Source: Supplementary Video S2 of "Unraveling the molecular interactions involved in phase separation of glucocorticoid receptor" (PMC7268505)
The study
GR is a hormone-activated transcription factor that, once bound by ligand, is found in the nucleus both spread through the nucleoplasm and in small membraneless spots called foci. The authors combine live-cell imaging, chemical treatments and GR mutants to examine the physical properties of these foci and what their formation requires.

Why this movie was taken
It is part of the basic description of how foci behave in untreated medium after hormone. Human U2OS osteosarcoma cells transiently express GR fused to GFP (green; brighter means more GR) and were incubated with the synthetic hormone dexamethasone for 30 min before filming. Single confocal plane, one channel, one panel: a highly magnified crop 2 µm wide, so individual pixels are visible and foci are near the optical resolution limit. Stated frame time 0.331 s, total 2.8 min. No clock or scale bar is visible in the two frames checked; the file may repeat the sequence, so matching file frames to real time is uncertain. The small cross at the lower left of the first frame is unexplained.

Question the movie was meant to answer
How do individual GR foci behave over a few minutes, in position, shape and brightness?

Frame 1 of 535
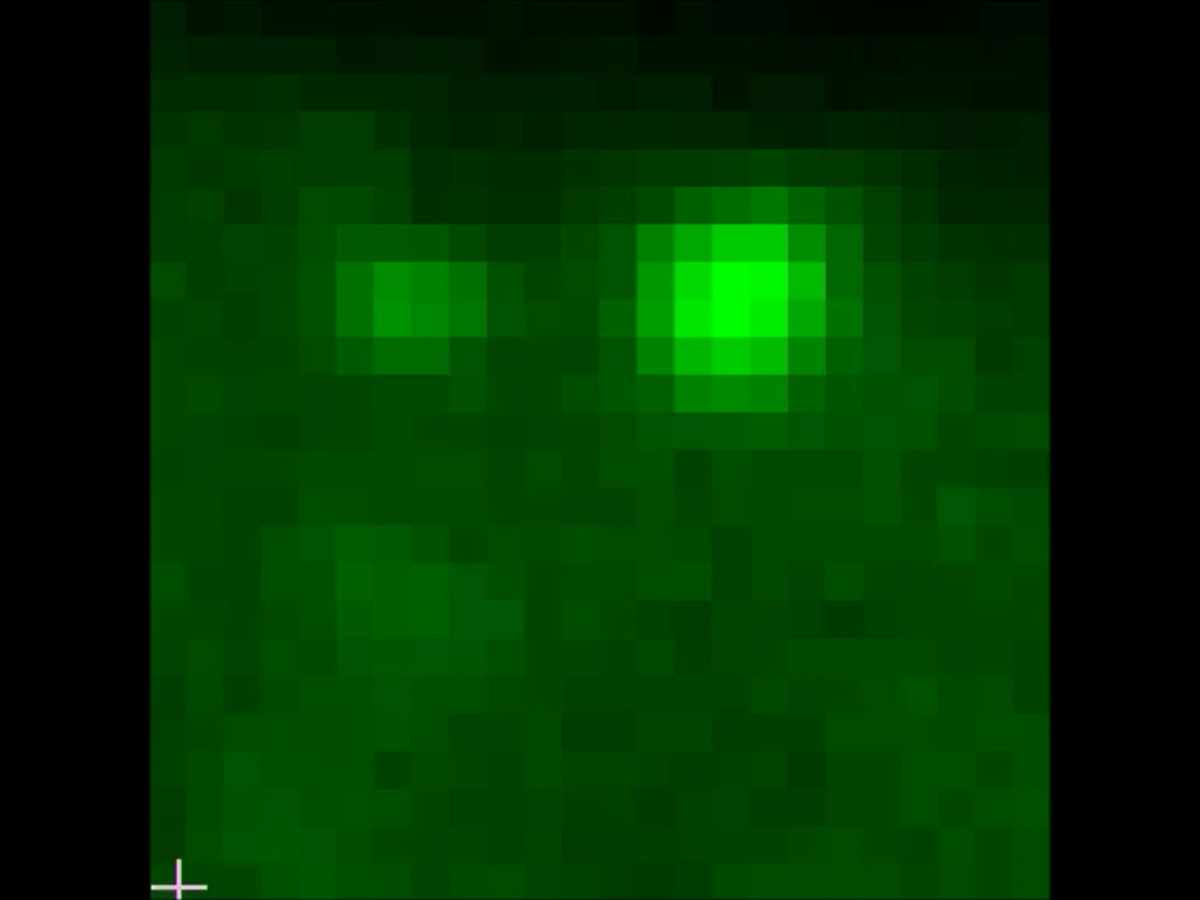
The hormone-loaded glucocorticoid receptor has divided itself between a diffuse nucleoplasmic pool and small concentrated foci, the state expected 30 min after dexamethasone. In other work, unliganded GR sits largely in the cytoplasm with chaperones such as Hsp90; hormone drives it into the nucleus, where in hamster cells it stays in DNA-dependent foci for only about 0.5–1 s at a time and meets the coregulator NCoA-2 (PMC5524710).

Here GR-GFP marks one strong focus roughly 0.3–0.4 µm across and a weaker one about 0.7 µm away, both standing out from a dimmer, grainy background of dispersed receptor. A still fainter patch below the weak focus could be a small or out-of-plane focus, or just uneven nucleoplasm. GR fades toward one side of the crop, close to both foci; this is probably the nuclear edge or a region that excludes receptor, such as a nucleolus, but nothing here marks either. In another movie of this study, bright GR foci also sit on the rims of receptor-free, nucleolus-like bodies.

The strong focus probably holds more receptor, though the weak one could simply lie off the focal plane, and near the resolution limit their true size and shape are uncertain. No membrane is thought to hold foci together, so receptor should exchange with the surrounding pool. Filming over minutes tests whether foci stay put as if tethered to chromatin, wander, fuse, or gain and lose receptor.

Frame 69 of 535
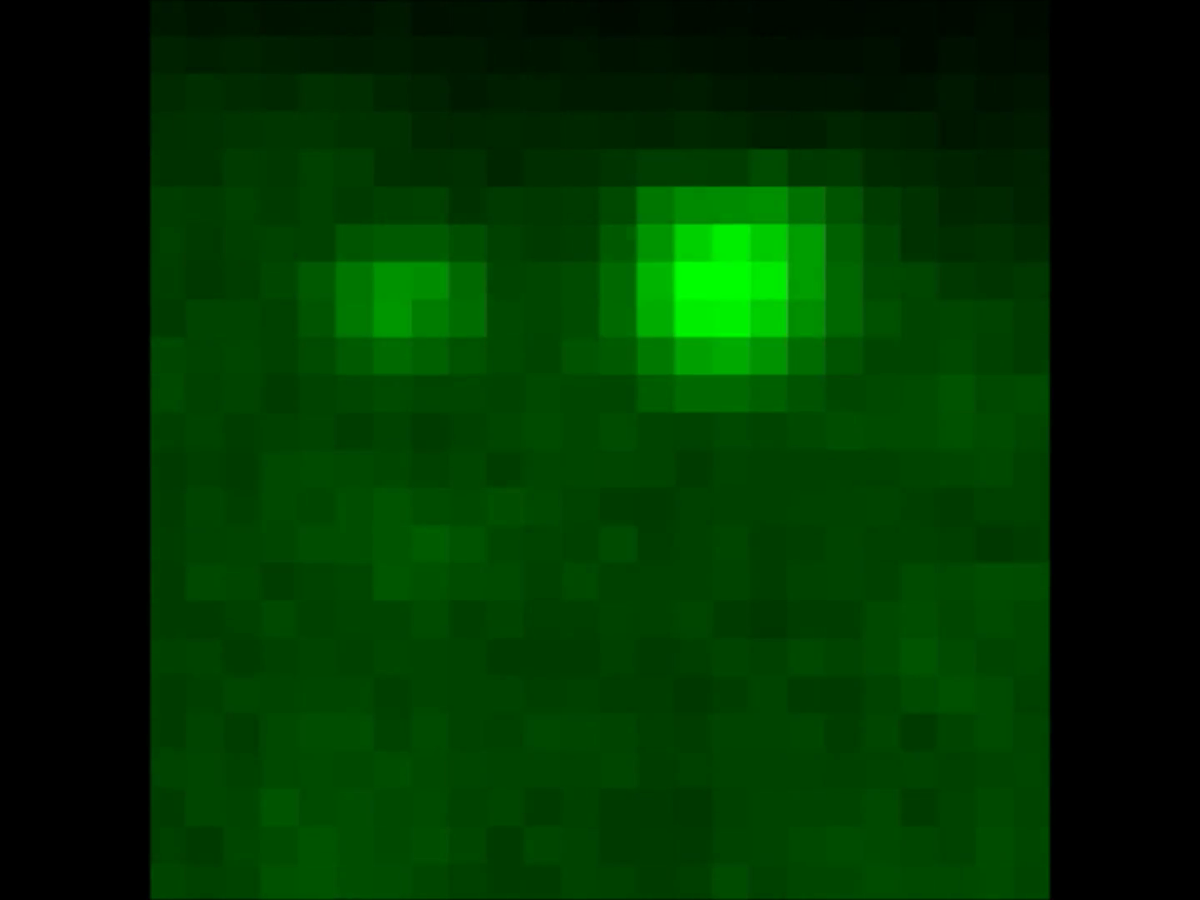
Both GR foci persist as separate bodies, moving only slightly. Most of this stretch is one held opening image, so the foci have had only about 9 s to move, and their small shifts say little yet about how tightly they are held. The strong focus shifts by about 0.04–0.05 µm, while the weak one wavers by a similar amount and ends near its start. The two shifts do not fully match, so whole-cell drift probably isn't the only cause, though motion this small is close to the measurement limit. In other work, human chromatin loci wander subdiffusively over roughly 0.1–0.15 µm in 80 s (PMC10022681), so tethering is plausible but not shown.

Neither focus clearly gains or loses receptor, although the strong focus saturates the display at its centre, so its peak could hide a change. Stable signal would not mean fixed molecules: balanced exchange with the dispersed pool would look the same. The strong focus stays roughly round. The faint patch has lost contrast and now lies closer to the weak focus, so it may be a dim focus leaving the plane or a passing unevenness in receptor.

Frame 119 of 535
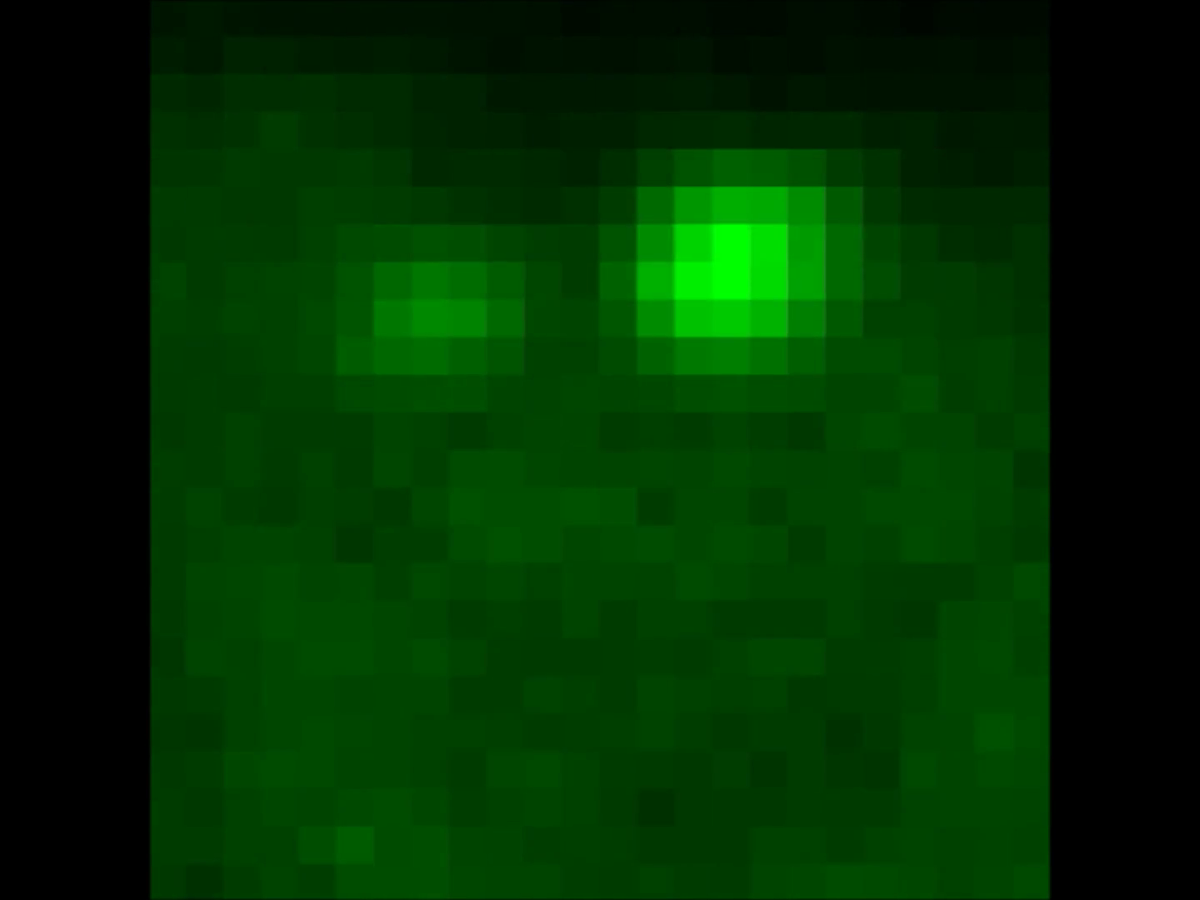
The two GR foci are moving independently: over this interval the weak focus moves roughly 0.08–0.1 µm, mostly toward the strong one, while the strong focus shifts about half as far, toward the receptor-poor edge. Their spacing narrows from about 0.73 to 0.67 µm, and nothing bridges them. Such different directions are hard to explain by whole-cell drift and strengthen the case for local motion. The weak focus moves mainly in the second half, so this looks more like an irregular jiggle than steady attraction; chromatin motion or restricted diffusion could both produce it.

The strong focus briefly stretches along a diagonal early on, to about 1.3 times as long as wide, and then returns to a near-round outline within several seconds. It is therefore a deformable body, or two unresolved parts moving slightly against each other, while its total receptor signal stays level with the pool. The weak focus ends dimmer and more spread out, which could be a slight change in focal depth rather than receptor loss.

The faint patch recurs at successive moments and seems to shift in the same general direction as the weak focus before blurring out. That makes a real but dim receptor enrichment somewhat more likely than noise.

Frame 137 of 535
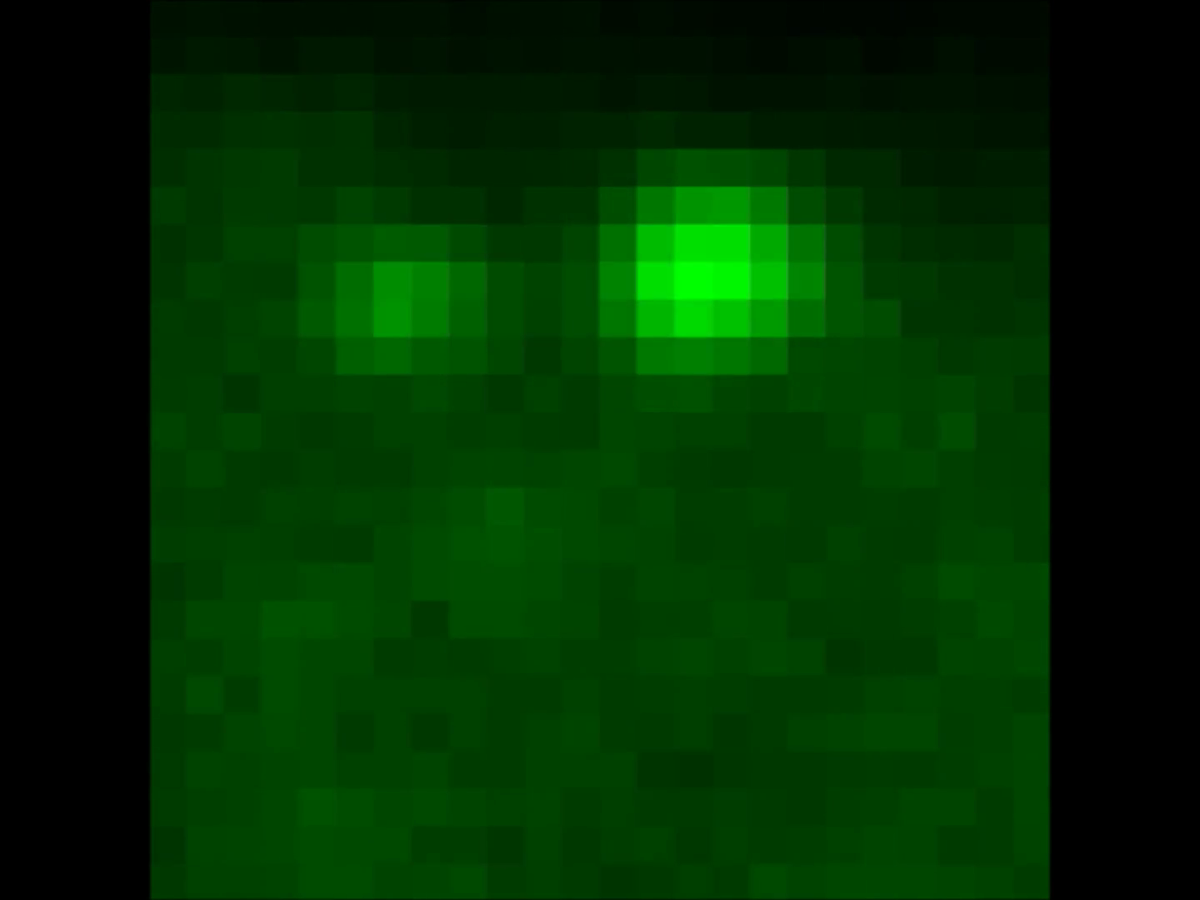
Both GR foci now move sideways together rather than independently. Each shifts roughly 0.05–0.07 µm in the direction from the strong focus toward the weak one, so their spacing barely changes. The strong focus moves gradually and also slips slightly back from the receptor-poor edge, whereas the weak focus makes most of its shift late, reversing much of its earlier approach. Shared drift of the nucleus or coherent movement of local chromatin probably contributes. The unequal timing and opposite small shifts relative to the edge hint at added local motion, but they are close to the measurement limit. The reversal fits confined jiggling better than one focus drawing in the other.

The weak focus is more compact and its peak about 15% brighter, while its total signal barely changes, so its earlier spreading was probably a focal change or flicker, not receptor loss. The strong focus keeps its signal and near-round form. The faint patch recurs as a broad, weak receptor enrichment but never sharpens into a clear focus.

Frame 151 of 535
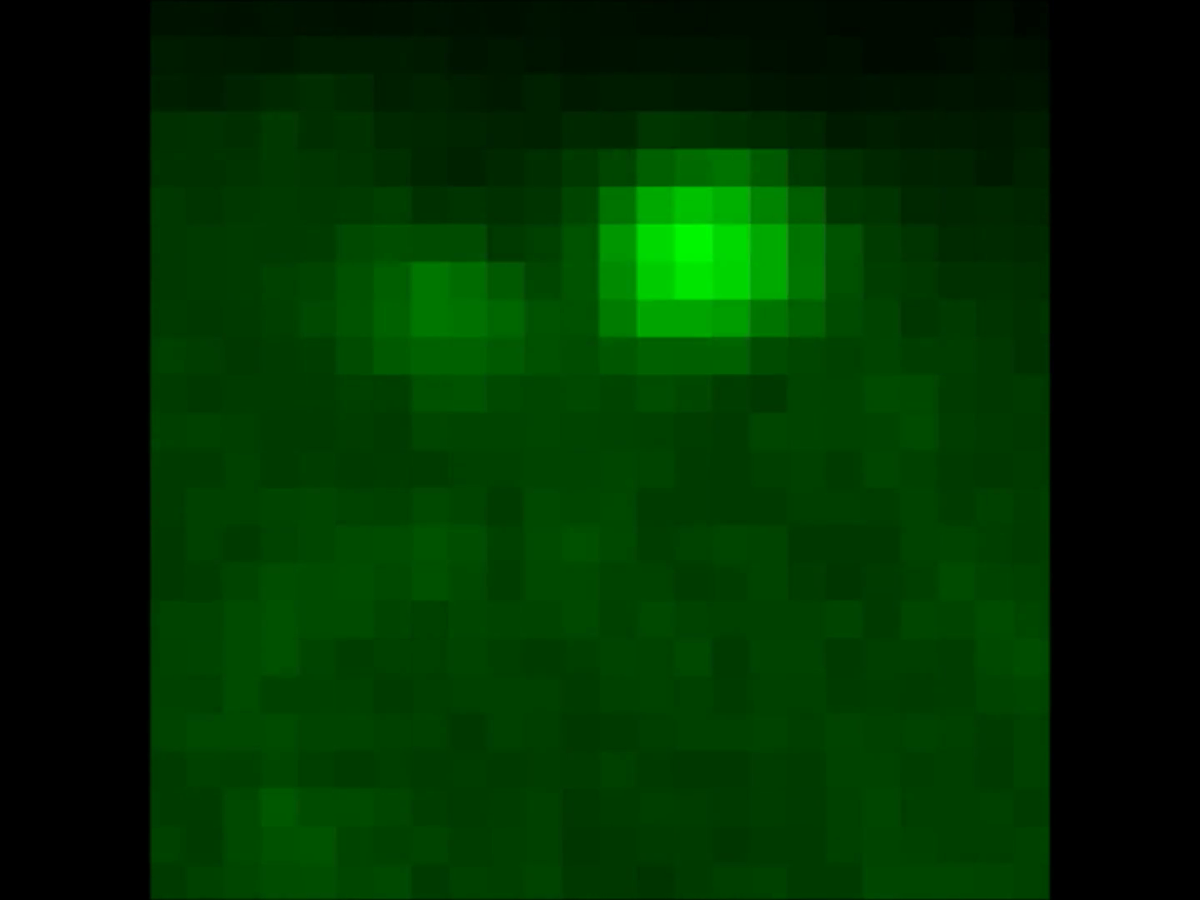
The weak GR focus again moves independently of its neighbour, swinging back toward it after the retreat seen in the last interval. The strong focus moves first, slipping about 0.03–0.04 µm toward the receptor-poor edge and then holding. The weak focus stays nearly in place until late, then shifts roughly 0.08 µm toward the strong one and slightly away from that edge. Their spacing narrows by about a tenth of a micrometre, but a dimmer gap remains, so they have not fused. Repeated approach and retreat fits two bodies jiggling within limits, perhaps on separate chromatin segments, better than steady attraction.

The weak focus dims and spreads as it approaches, as it did during its earlier approach. It probably tilts out of the focal plane along this path, though brief receptor loss is possible. The strong focus keeps its receptor signal and compact form. The faint patch dissolves into the uneven dispersed pool, so it is either transient or out of plane.

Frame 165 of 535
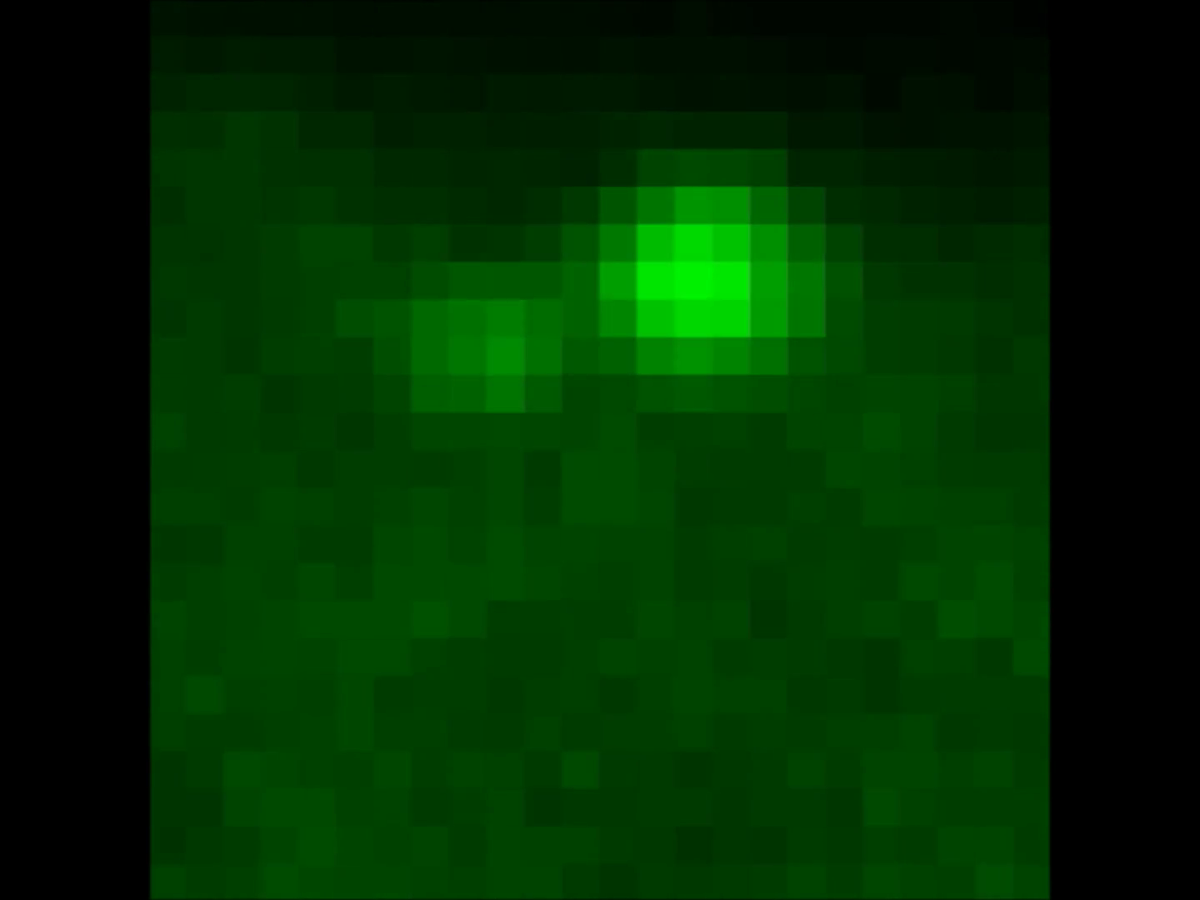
The two GR foci share part of their motion here, while the weak one also moves closer to its neighbour. Both shift away from the receptor-poor edge, the strong focus by about 0.05 µm and the weak one by roughly 0.08 µm. The edge seems to move the same way, so nuclear drift or coherent chromatin movement probably contributes. The weak focus also moves about 0.09 µm sideways toward the strong one, narrowing their spacing to roughly 0.5 µm. A dimmer gap remains, so this is approach without visible fusion, and local chromatin motion could still explain it.

The weak focus becomes more compact and slightly brighter as it approaches, which weakens my earlier suggestion that this path carries it out of focus; flicker or small depth changes remain possible. The strong focus keeps its receptor signal and near-round form. The movement looks stepwise, but the background grain barely changes during the pauses, so repeated or blended frames may create those pauses.

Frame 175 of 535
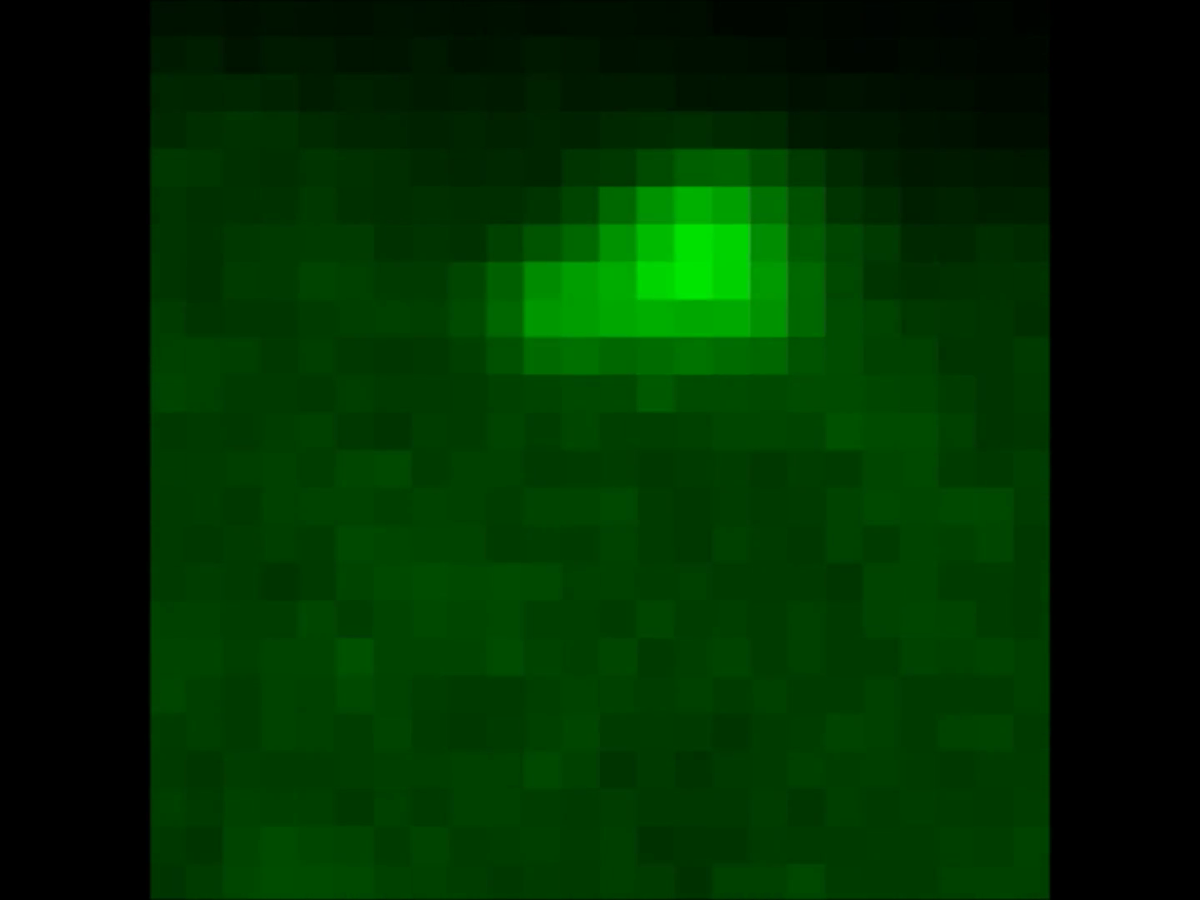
The weak GR focus has closed onto the strong one, and their signals now form a single asymmetric body, which looks like the start of a merger. The weak focus travels about 0.2 µm, while the strong focus shifts only slightly, toward the receptor-poor edge. A narrow bridge appears first, then the dim gap fills quickly. The weak focus remains as a side lobe, its centre roughly 0.3 µm from the strong peak.

That spacing is near the resolution limit, so touching, passing at a different depth and true fusion cannot yet be separated. Liquid-like bodies that coalesce would be expected to round up, whereas foci held on separate chromatin segments could stay lobed or part again. The lobe's brightening and the filled gap could come from overlapping blur alone, without any gain of receptor, and the strong peak dims only slightly. This approach exceeds the earlier back-and-forth, so my picture of two narrowly confined foci is weaker, though chance motion could still have brought them together.

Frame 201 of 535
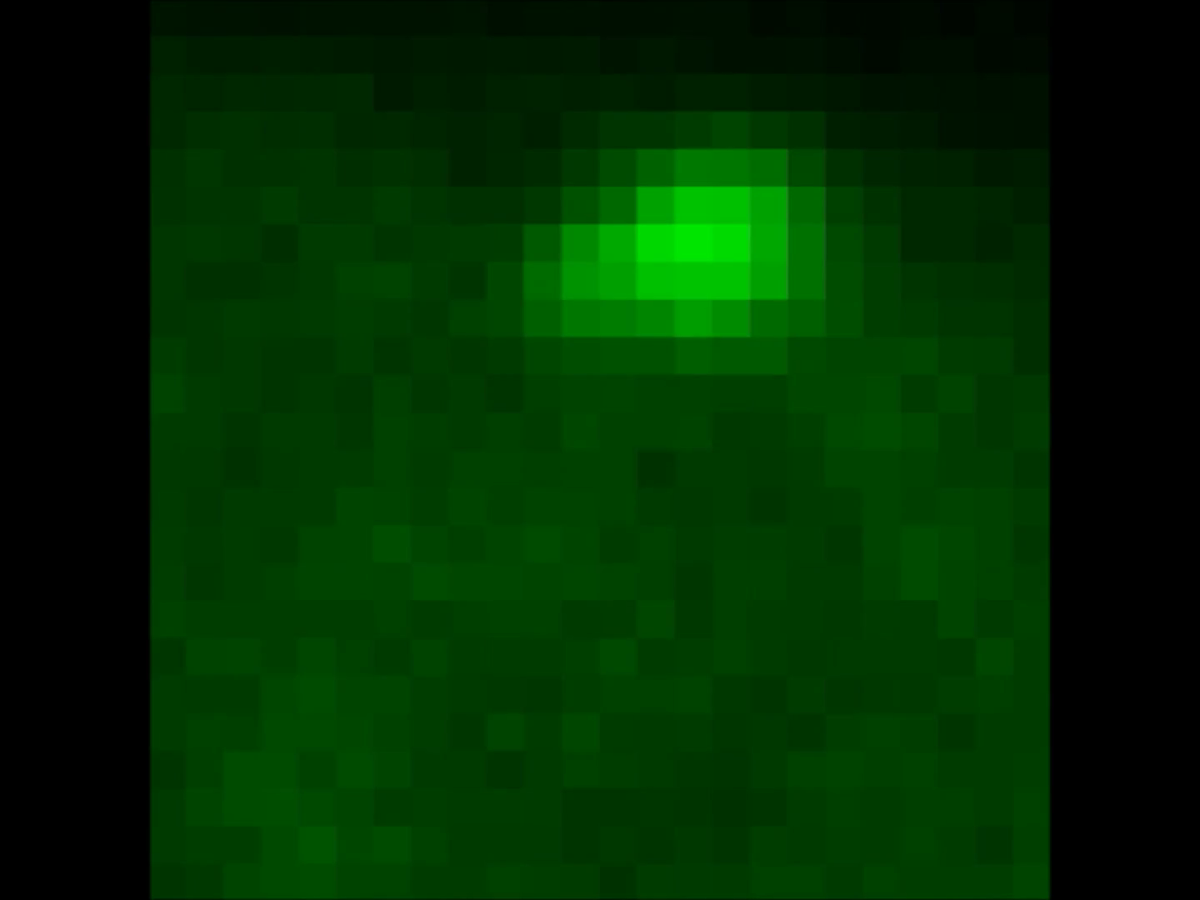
The joined GR foci begin to draw together into one body, as expected if two liquid-like assemblies coalesce and surface tension pulls in the lobe. The outline loses its notch, but the body stays about 1.45 times as long as wide, so this is the start of rounding rather than its completion. The side lobe's centre comes about 0.05 µm nearer the strong peak and its tip dims, while the peak stays about as bright.

The body's total signal, measured against the dispersed pool, stays close to that of the two foci before they met and clearly above that of the strong focus alone. The weak focus has therefore not simply left the focal plane or dissolved, which strengthens the case for joining. Fusion is still not proven, because the weak focus could be sliding over or under the strong one within the thickness of the optical section. A tapered shoulder remains on the side it came from.

Late on, the whole body slips about 0.05 µm toward the receptor-poor edge, and the edge recedes the same way by a similar amount. Nuclear drift or coherent chromatin motion probably carries most of that slip.

